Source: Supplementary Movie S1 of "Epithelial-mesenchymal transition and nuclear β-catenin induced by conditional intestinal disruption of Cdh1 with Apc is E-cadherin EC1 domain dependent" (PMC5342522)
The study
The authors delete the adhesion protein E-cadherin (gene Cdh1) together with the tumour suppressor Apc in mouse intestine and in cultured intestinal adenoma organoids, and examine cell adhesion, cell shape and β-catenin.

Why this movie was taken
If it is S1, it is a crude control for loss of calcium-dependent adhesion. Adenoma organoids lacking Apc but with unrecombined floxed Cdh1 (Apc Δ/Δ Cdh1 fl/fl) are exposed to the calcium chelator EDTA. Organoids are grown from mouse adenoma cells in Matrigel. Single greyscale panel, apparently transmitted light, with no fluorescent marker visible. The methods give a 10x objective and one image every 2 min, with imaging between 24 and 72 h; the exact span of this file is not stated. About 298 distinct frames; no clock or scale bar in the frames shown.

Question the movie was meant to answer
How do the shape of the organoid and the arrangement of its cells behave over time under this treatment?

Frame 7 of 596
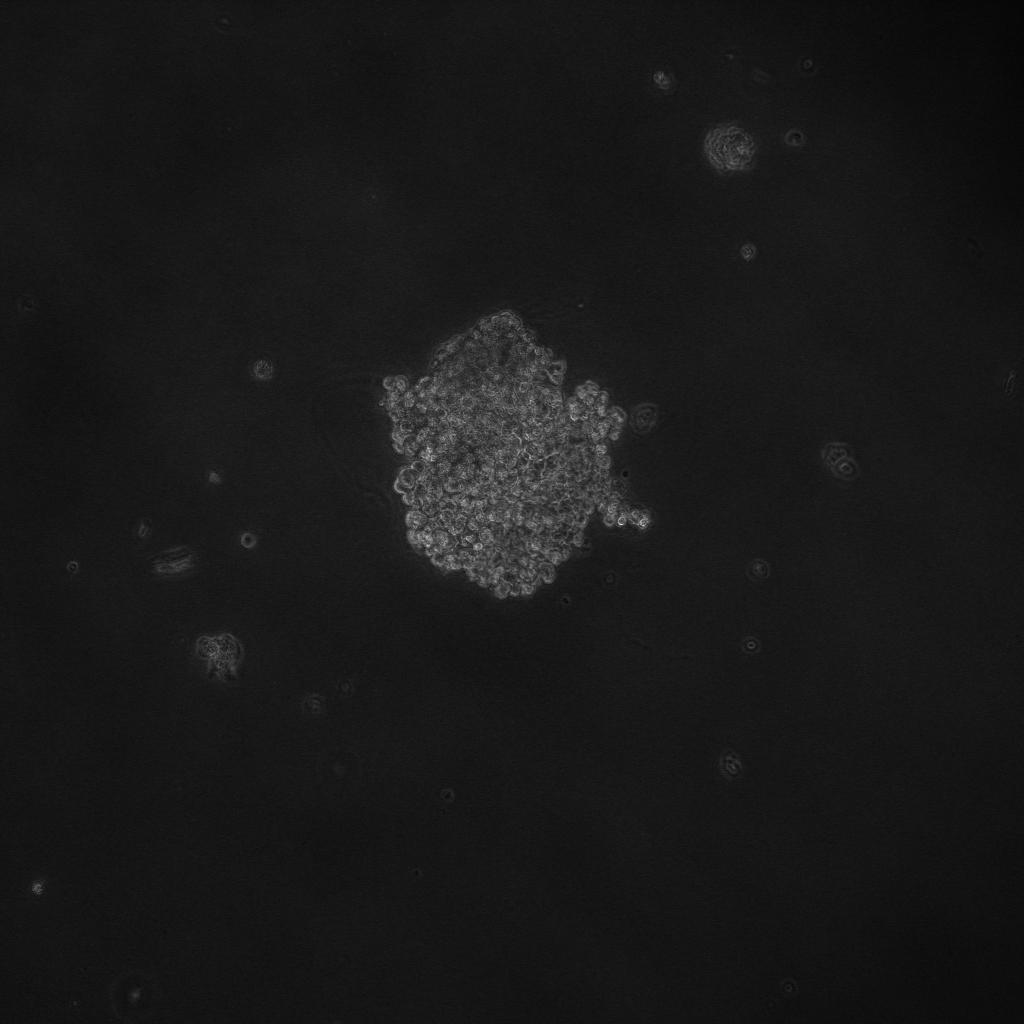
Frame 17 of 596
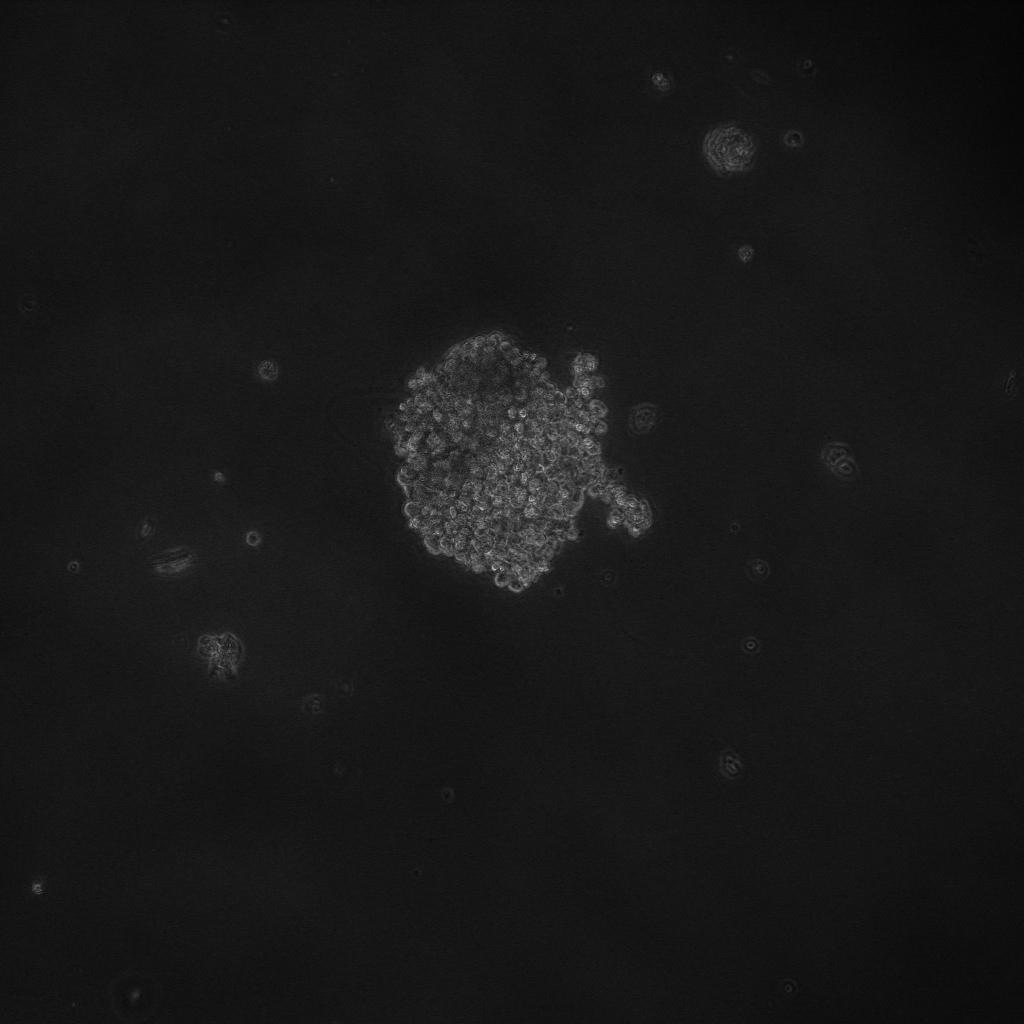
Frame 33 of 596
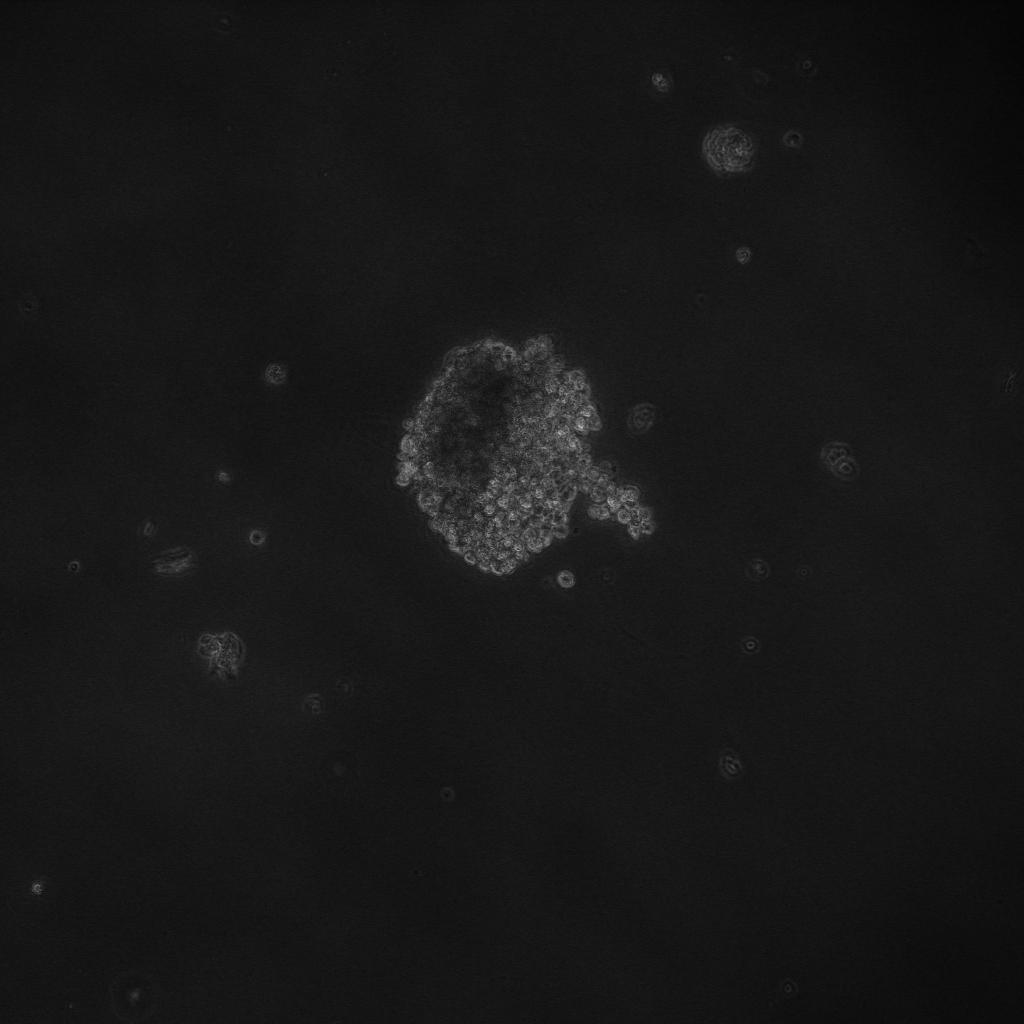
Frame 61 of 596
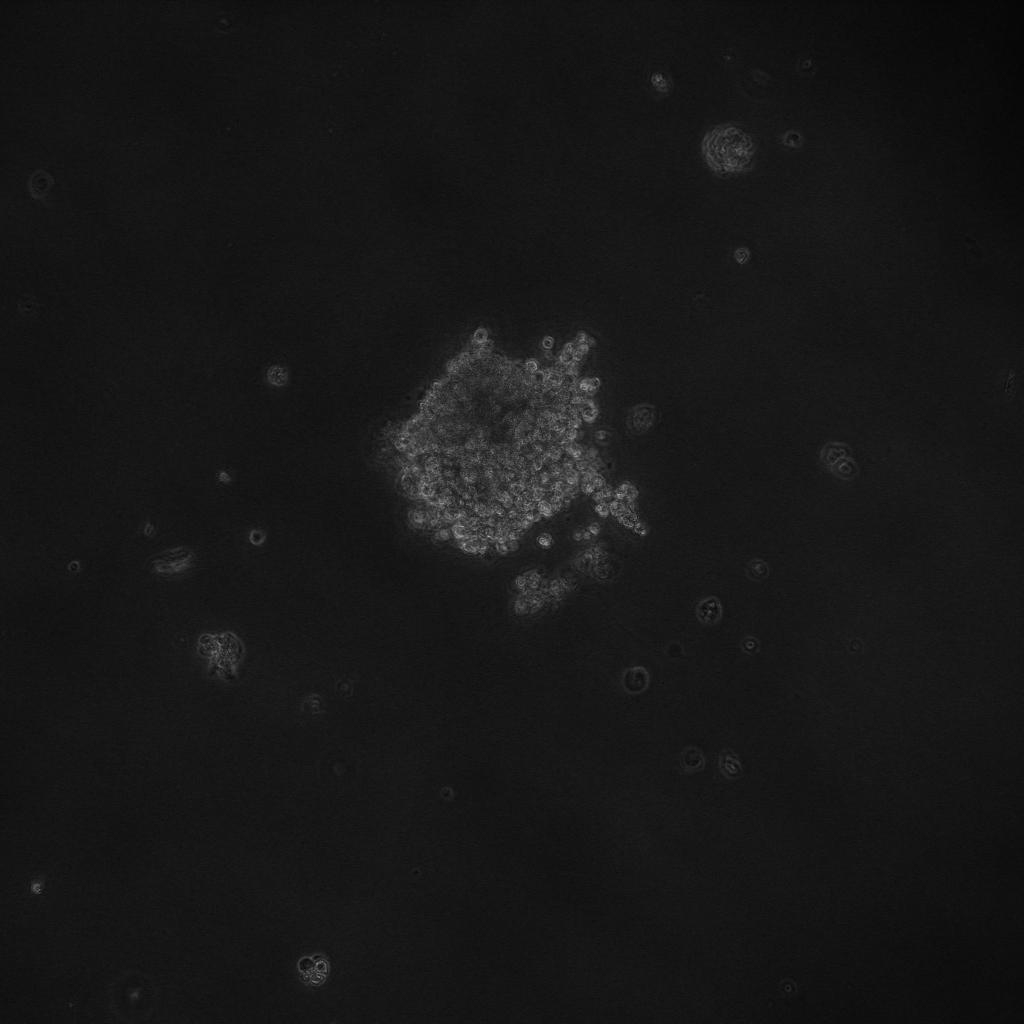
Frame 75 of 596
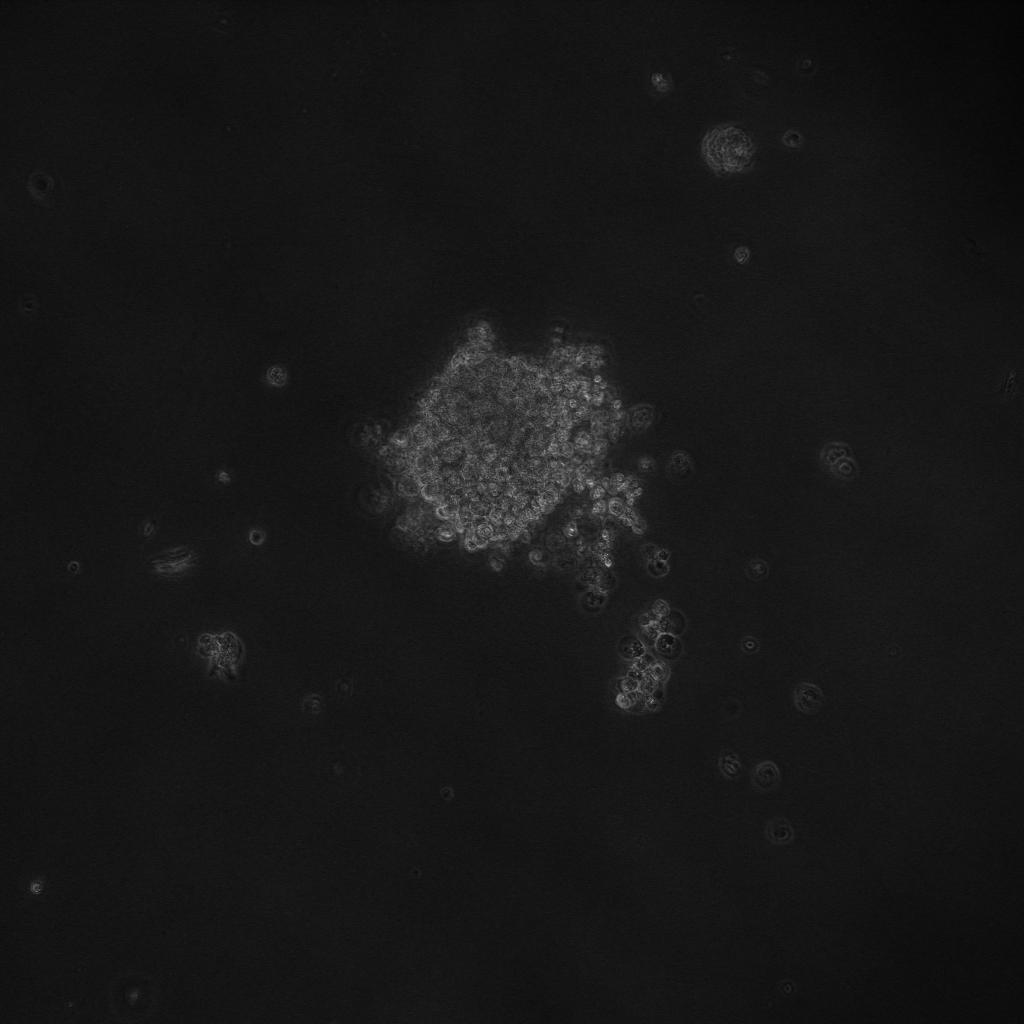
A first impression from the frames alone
A dark, borderless zone forms during contraction and disappears as shedding begins. Frames: a patch where single-cell outlines are lost appears at the rounded end by frame 17. It is largest around frames 33-51, then fades and becomes granular by 61-75. The margin beside it is smooth while it lasts. Its loss overlaps the first shedding, and it lies on the side where gel bodies were pulled inward. Inference: this may be a short compaction phase that fails as adhesion drops, or a torn epithelial sheet curling and thickening before it relaxes. Established: EDTA-assisted matrix removal is used to make enteroids evert to apical-out polarity, so an abortive folding or eversion is worth considering. The notes drop the zone as a failed sign of adhesion and do not treat its collapse as an event.

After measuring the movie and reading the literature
Shrinking EDTA-treated organoid briefly shows a dark patch
In the one organoid filmed, very probably under calcium removal, one side goes dark as the clump shrinks and brightens again as it re-spreads and sheds clusters; a clump piled up too thick or steep to image clearly is the simplest cause, but depth was never measured.

The tests that would settle this (depth, contact markers, myosin inhibition, a second filmed EDTA organoid) cannot be run here, so cause is inferred throughout. The dark patch itself is real, in 1 of 1 organoid.

What is seen. The clump loses about 39% of its projected area by frame 45. A lobe and notch at the upper left close by about frame 13, with flow towards them. There a dark patch grows to a quarter of the core at frame 40, then fades; it is above half its peak from frame 22 to 56. The rest of the core stays bright and the background is steady. Static debris blurs somewhat during onset but does not follow the loss.

What needs correcting. 'Loss of borders' is largely dimming: texture falls no faster than brightness, though outlines cannot be resolved inside the patch. Loss overlaps the first cluster's release at frames 56-57, but a single cell leaves at frames 24-25 while the patch is growing and another by about frame 49. The patch is therefore not a compact state whose failure starts shedding. Its margin is nodular by about frame 41.

Explanation, about 60%. During the episode darkness follows projected area (rho -0.98 frames 1-40, -0.78 frames 40-68), and a weak patch returns at the same place around frames 233-281. I infer a thicker or steeper mound that later thins. Several results go against a simple version: the area link reverses in frames 69-160 and vanishes after 161; at equal area the patch is up to about five times smaller on re-spreading; detrended links are weak and no lag is resolved. Tissue shrinks equally in bright and dark regions, and 3 of 3 shrinking cysts in the untreated-by-EDTA movies brighten. A fold that opens (17%) or true compaction (9%) is not excluded.

Source and literature. The authors report collapse and fragmentation after chelation. In Figure S11a, 2 of 4 treated organoids have dark centres lasting to 36 hours, and the other 2 brighten. Dark cores are known in spheroids, and contraction during calcium depletion in intestinal monolayers. Published eversion turns an intact enteroid as a unit; no surface is seen turning over here. What remains new is only the transient time course in one organoid.

Verdict: observation confirmed; compaction failure or eversion not demonstrated; low interest.

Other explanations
1. Torn sheet curling or folding over (abortive eversion), ~17%. For: at frames 21-29 the patch has a fairly straight diagonal edge and lies where the notch closed; the hysteresis suits a fold that opens. Against: no sheet edge is seen sliding over the patch, no inside-out movement, and it fades in place. Published eversion is a whole-unit turning of intact enteroids.
2. True compaction, a brief merging of contacts that then fails, ~9%. For: smooth margin at frames 33-37; hysteresis would also fit. Against: texture/brightness does not fall, a cell detaches while the patch grows, contraction is clump-wide. Contacts were not imaged, so it is not excluded.
3. Stage or focus drift, alone or as main cause, ~8%. For: debris A sharpness drops during onset. Against: only one part of the clump darkens, and debris does not recover when the patch does.
4. Dying or pyknotic cells or debris, ~6%. For: the paper reports pyknosis within minutes to hours. Against: the region recovers its brightness.

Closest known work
Nearest: PMC5342522 (source, opened). Same treatment and tissue, collapse and fragmentation, and 2 of 4 dark-centred treated organoids in Fig S11a; there the dark centre persists and is not discussed. What is left as new is only the time course in one organoid: a one-sided patch that comes and goes and overlaps the first cluster release.
PMC11820107 (opened, passages): spheroids show a darker core in brightfield or phase contrast, studied against thickness by side view; untreated or drug-treated tumour spheroids over days.
PMC1444913 (opened, passages): calcium depletion makes intestinal epithelial monolayers form contractile F-actin rings that drive junction disassembly within 1 h; no optical patch.
PMC6391775 (opened, passages): EDTA frees enteroids that later evert to apical-out as an intact unit.
PMC6361217 (opened, passages): area shrinkage and compaction in forming spheroids, the reverse situation.
Searches found no report of a transient dark zone during chelation.

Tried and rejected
Repeated or spliced frames: none found. Lamp or background change: background 23-26 throughout while the lower-right core stays bright. Focus drift as timer of the loss: debris A does not follow it (debris B drift values unstable, not used). Patch loss before the first detachment: rejected. Patch as a site of special convergence: not supported, shrinkage is clump-wide. Area as a sufficient predictor of darkness through the movie: rejected. Lead-lag of area and darkness: unresolved. Shrinking cysts as a test of darkening: opposite sign, 3 of 3. First script ran out of memory; the automatic object list is cluttered with static debris, so detachment frames come from viewing.

